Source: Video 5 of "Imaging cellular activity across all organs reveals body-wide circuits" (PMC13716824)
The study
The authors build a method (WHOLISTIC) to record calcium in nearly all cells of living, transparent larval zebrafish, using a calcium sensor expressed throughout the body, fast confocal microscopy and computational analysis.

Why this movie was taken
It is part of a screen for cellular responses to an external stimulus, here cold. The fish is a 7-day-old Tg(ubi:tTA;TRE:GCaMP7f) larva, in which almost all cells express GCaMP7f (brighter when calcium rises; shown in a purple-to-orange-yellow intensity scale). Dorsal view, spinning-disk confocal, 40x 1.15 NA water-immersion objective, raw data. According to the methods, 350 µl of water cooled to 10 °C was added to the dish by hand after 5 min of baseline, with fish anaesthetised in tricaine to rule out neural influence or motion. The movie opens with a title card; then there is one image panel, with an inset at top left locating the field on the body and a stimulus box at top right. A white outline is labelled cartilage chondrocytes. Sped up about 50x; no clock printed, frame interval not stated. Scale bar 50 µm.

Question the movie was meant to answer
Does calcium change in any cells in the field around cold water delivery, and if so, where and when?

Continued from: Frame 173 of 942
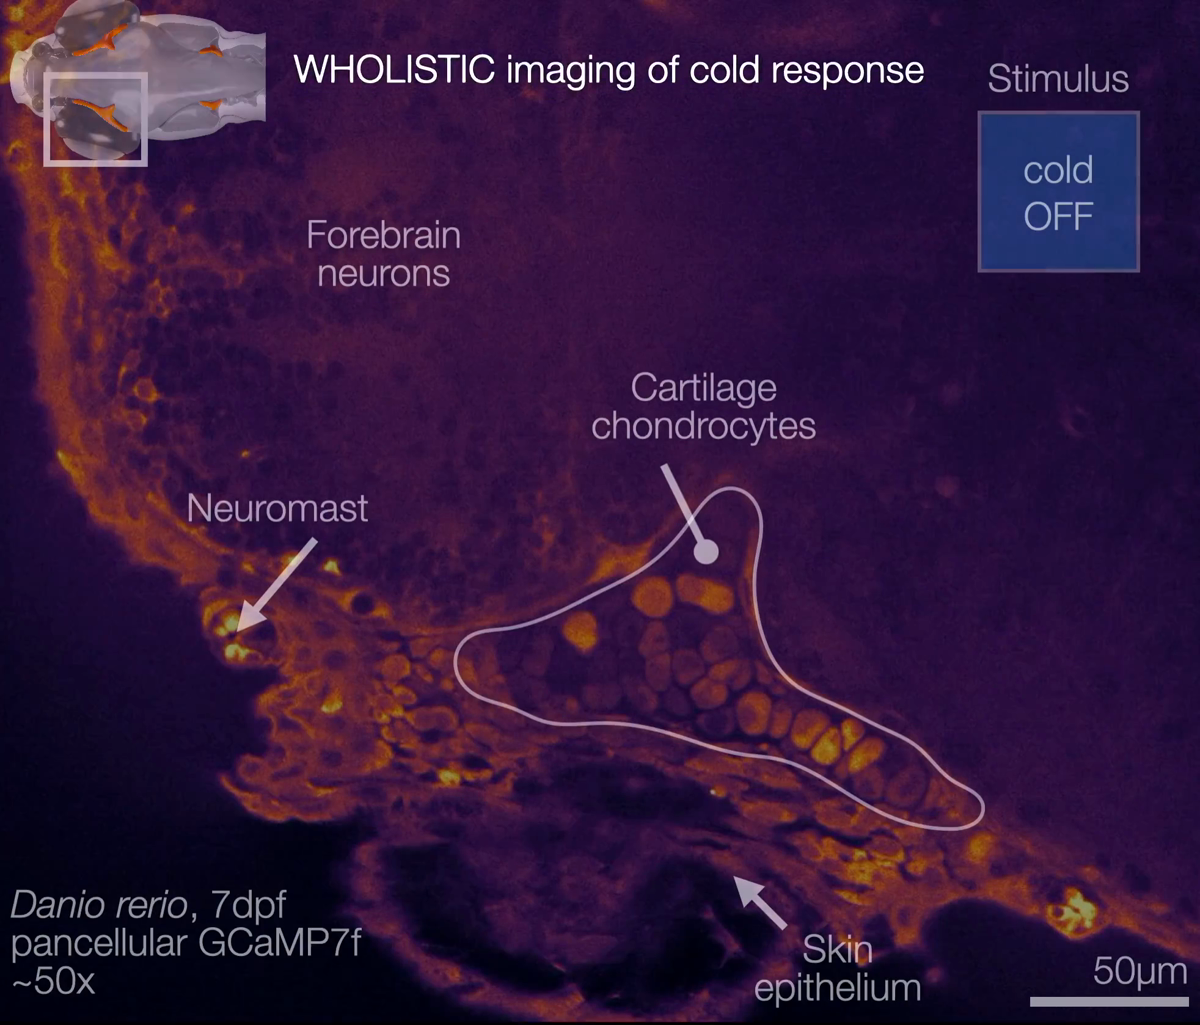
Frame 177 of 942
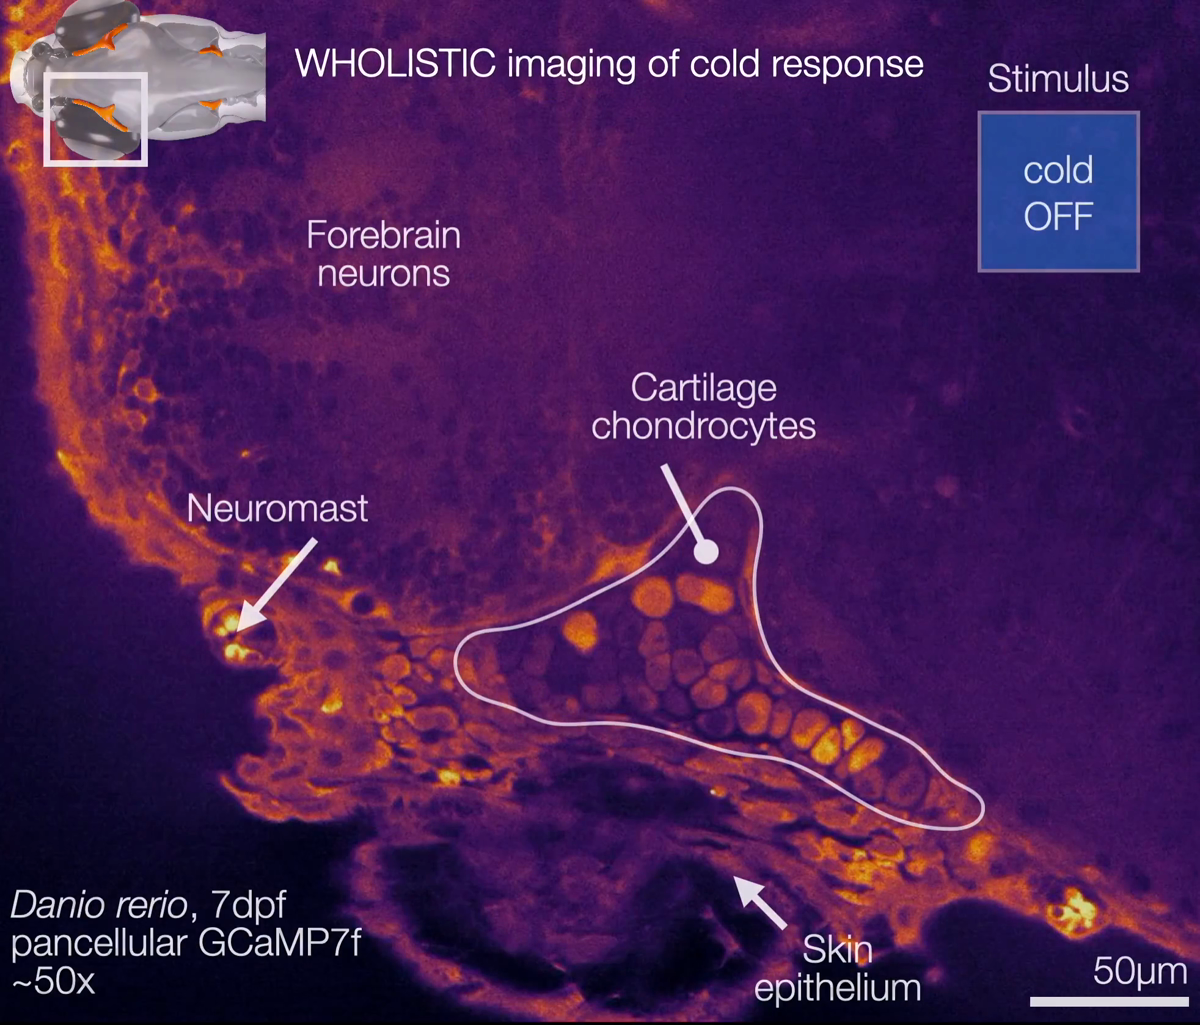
The tissue remains at baseline with the cold off, and no cell changes its calcium independently. Chondrocytes, skin and neuromast gain brightness together, along with the labels, so the fade-in continued past the point where my last note said it was finishing.

Neighbouring chondrocytes keep their sharp contrast, bright beside faint. Uneven expression could explain this, because TRE-driven transgenes in other zebrafish lines are often silenced in some cells and not others. GCaMP7f is also too large to pass through gap junctions and even out. If so, a faint chondrocyte could still respond strongly, and each cell should be judged against its own baseline.

Forebrain cells now show more clearly as closely packed dark, rounded centres, probably nuclei, with only thin signal-bearing rims. That small cytosolic volume helps explain their dimness, and weak calcium changes there could be missed more easily than in the well-filled chondrocytes.

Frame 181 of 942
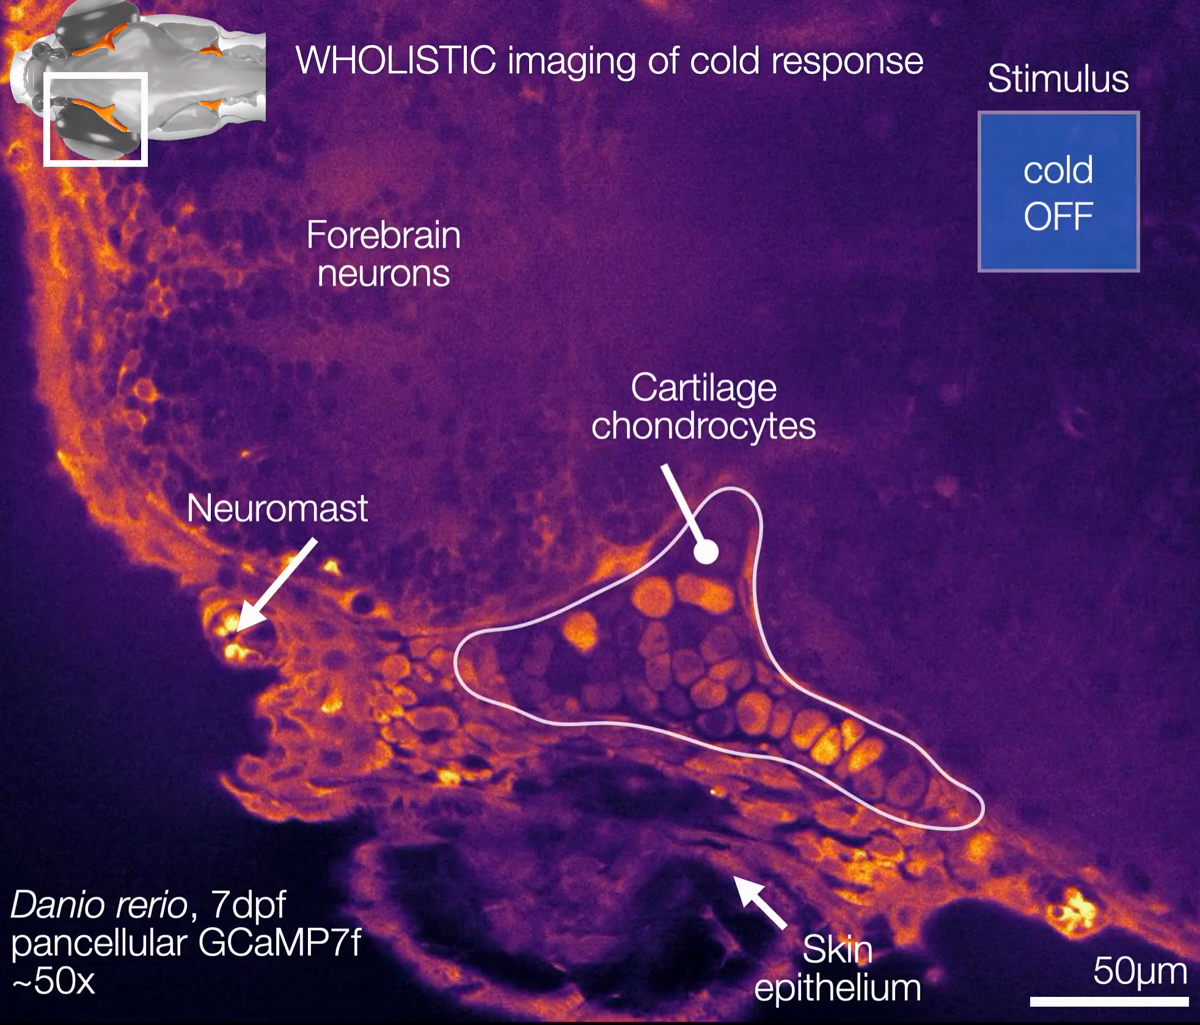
The tissue is still at rest with the cold off, and no chondrocyte, skin cell or neuromast cell changes its calcium on its own. The last small rise is shared by all tissues and the labels, which now look fully bright, so the fade-in seems complete and this frame can probably serve as a first usable baseline. The bright chondrocytes near the apex and in the tail-side arm keep their rank over faint neighbours.

The neuromast's bright cells are also steady. In other work, hair cells keep some transduction channels open at rest, which lets calcium in continuously; that may add to their brightness here, though high sensor expression would look the same.

The rounded structure beneath the skin is probably the top of the eye, judging from the locator. Its dark patches may be pigment absorbing light, so their darkness should not be read as low calcium.

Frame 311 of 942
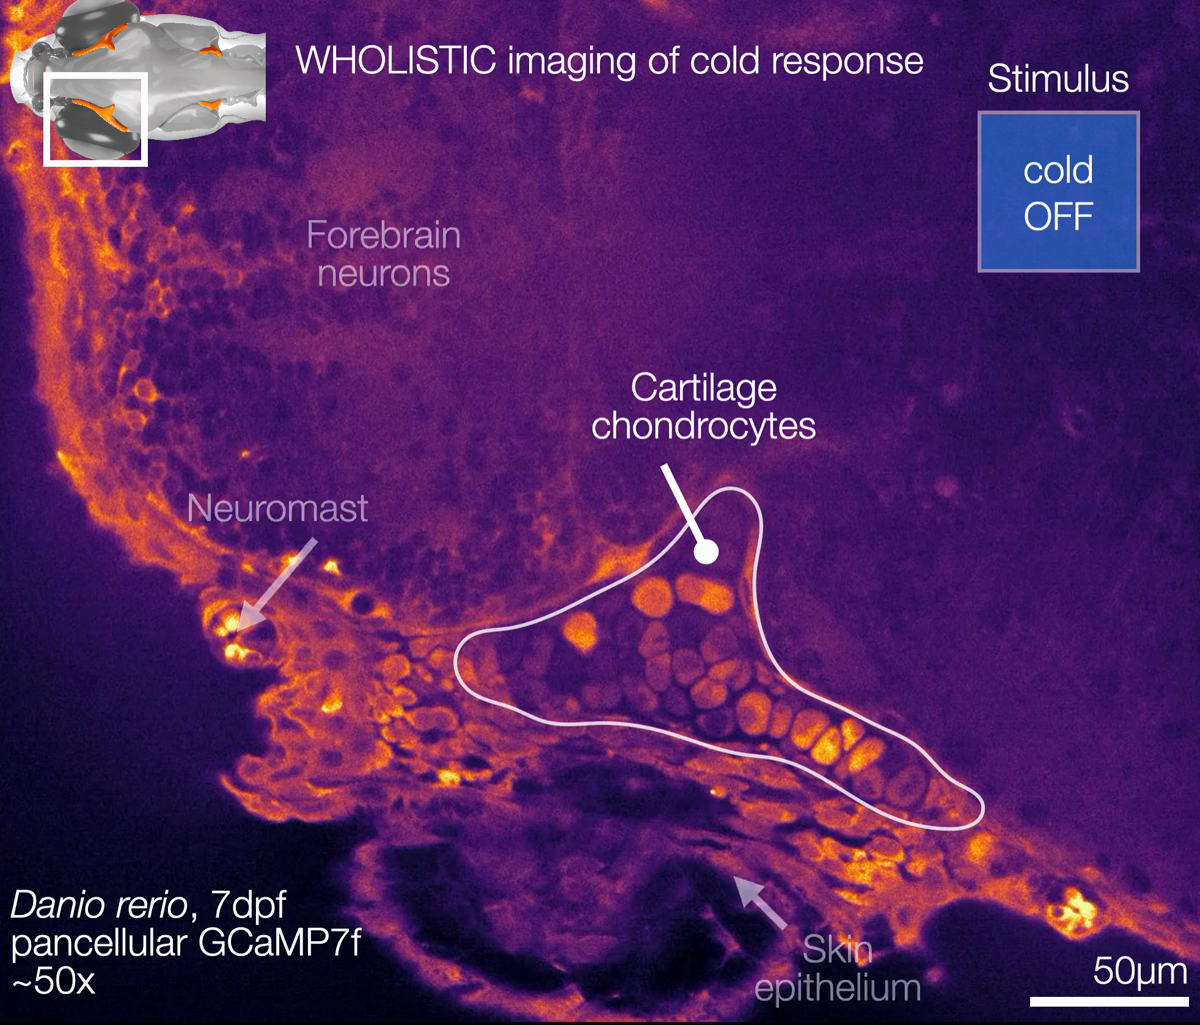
No cell changed its calcium visibly over this interval, with the cold still off: the chondrocytes, skin, forebrain neurons and both neuromast-like clusters keep the same GCaMP7f signal, the same brightness rank and the same positions. Only the labels change, with those for the other tissues fading while the chondrocytes' stays.

This stillness should not be counted as minutes of proven quiet baseline. At about 50x, living tissue would probably show some drift, moving blood cells or an occasional spontaneous transient, even under tricaine. The cells instead look so nearly identical throughout that the movie is probably holding one image while the labels are read. If so, the interval adds no time to the baseline, and whether these chondrocytes fire spontaneously at rest remains open. The contrast between bright and faint chondrocytes is likewise not shown to be stable over time, so uneven sensor expression remains only a plausible explanation.

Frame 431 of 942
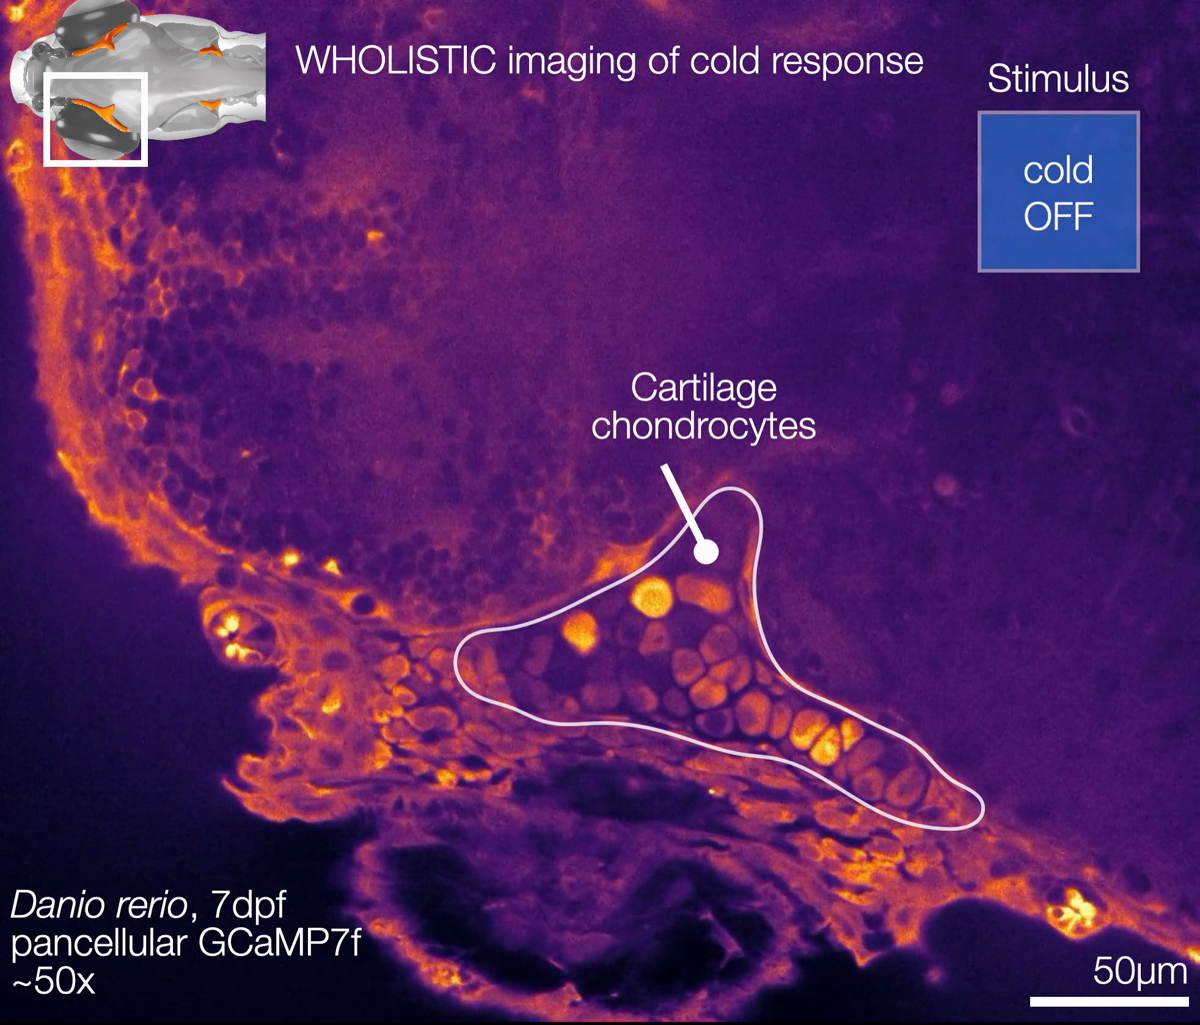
One chondrocyte near the cartilage apex probably raises its calcium spontaneously, since the cold is still off. This round cell creeps upward once live footage begins, then climbs faster near the end, to roughly 40% above its starting display level, while keeping its outline. Its elongated neighbour dims slightly, one chondrocyte in the tail-side arm loses about a third of its signal, and most others and the skin stay near their earlier level. Opposite changes in single cells argue against temperature or an illumination shift. The gradual rise suggests slow calcium release or entry, perhaps through store release or matrix-sensing channels, rather than a fast spike. It has not visibly spread to neighbours, so there is no sign of relay between cells.

A few faint chondrocytes deeper in the cartilage change apparent outline, and the neuromast shows its bright cells differently, so slight focal drift may contribute. A small spot in the forebrain also brightens, possibly one active cell or something passing through focus.

Real baseline is now running, so spontaneous activity must be subtracted from any cold response, and bright-versus-faint contrast cannot be purely expression.

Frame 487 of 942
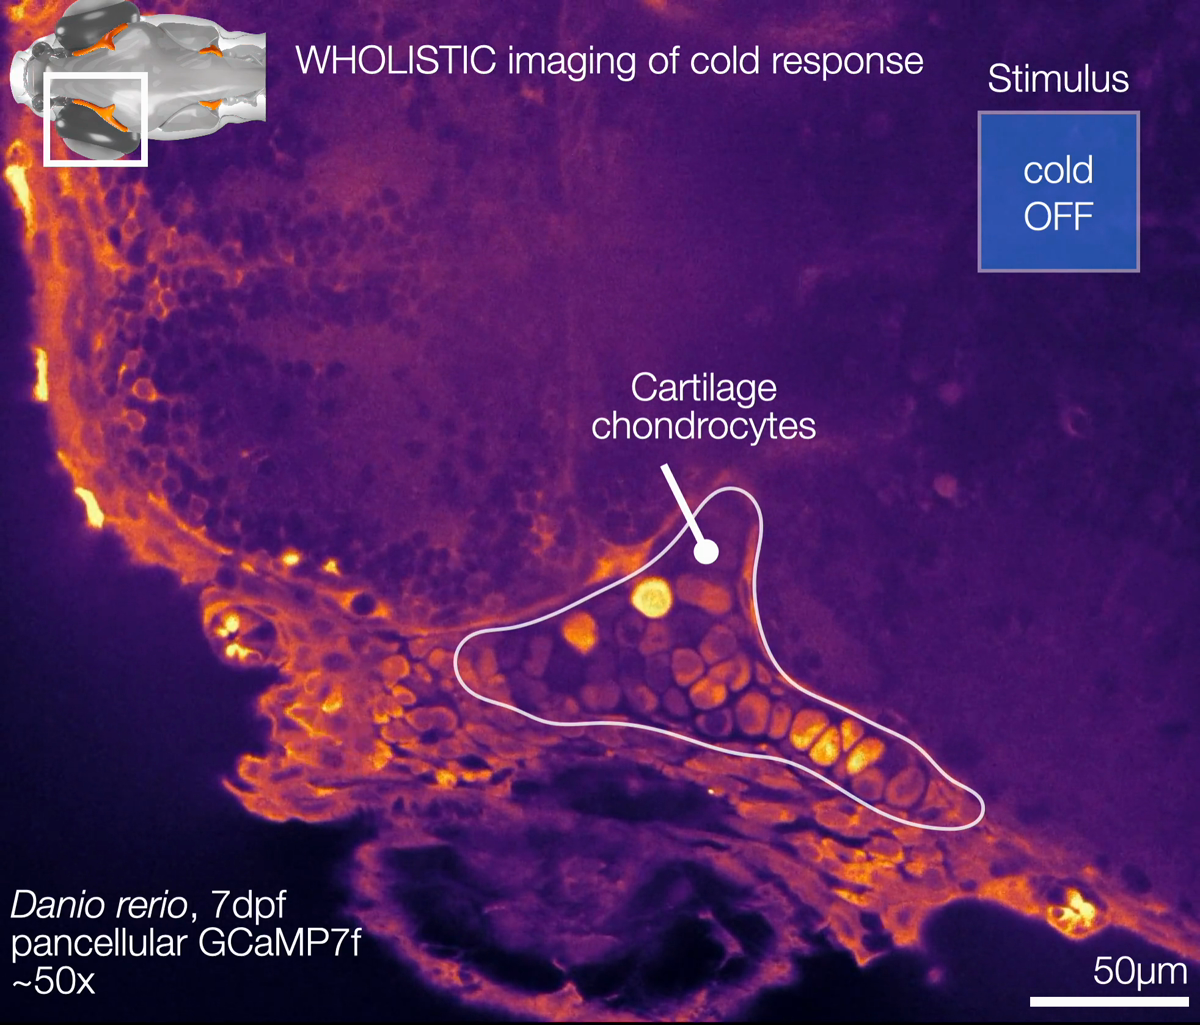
The skin is spontaneously active before any cold arrives. Between the neuromast and the cartilage, a patch of probable keratinocytes raises its calcium from small foci, peaks as an irregular, almost saturated area, and is nearly back to rest by the end. As it fades, an adjoining patch briefly lights up. That order could mean relay by gap junctions or released ATP, or simply independent firing. The fixed outlines and full recovery favour a calcium transient over focal drift. Thin surface cells along the head also brighten one after another, and three are bright by the end. Keratinocytes in living mouse skin also show calcium transients without injury [PMC5919969].

The round chondrocyte near the apex brightens further and holds, so its rise is sustained, unlike the skin's. The tail-side chondrocyte that had dimmed brightens again late in the interval, back to about its first level, so this cell's calcium rises and falls over minutes at rest. Most chondrocytes stay steady.

Fine forebrain processes flash briefly, so some activity persists under tricaine. Skin is therefore a less quiet reference than I earlier suggested: only a coordinated rise would stand out as a cold response.

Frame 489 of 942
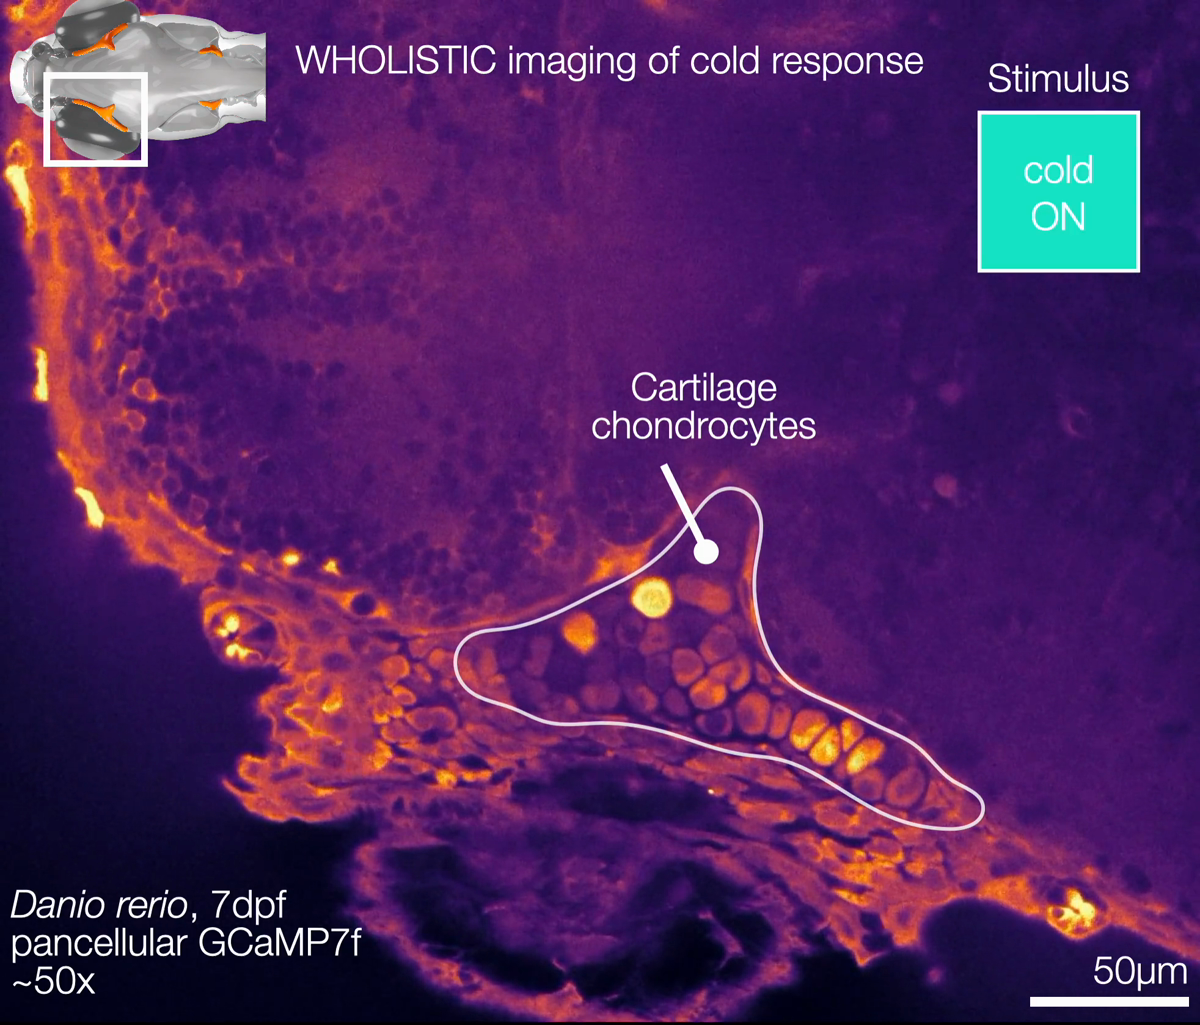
The cold is now marked on, but no cell has visibly responded yet: chondrocytes, skin, forebrain and both neuromast-like clusters keep the GCaMP7f signal they had just before. That is not evidence of insensitivity. The interval is only two frames, probably a few seconds of real time at most, and the marker gives the delivery time, not the temperature at the tissue. The added water must first mix with the bath and cool the fish, and any channel opening or slowing of pumps would follow that.

This moment sets the reference for each cell. The round chondrocyte near the apex and the bright surface cells along the head were already high before delivery, so their signal cannot be credited to cold. That chondrocyte is also near the top of the display scale, which could hide a further rise. The many dim or moderate chondrocytes have more room to reveal a response. The neuromasts' steadiness gives no sign so far that flow has stirred their hair cells.

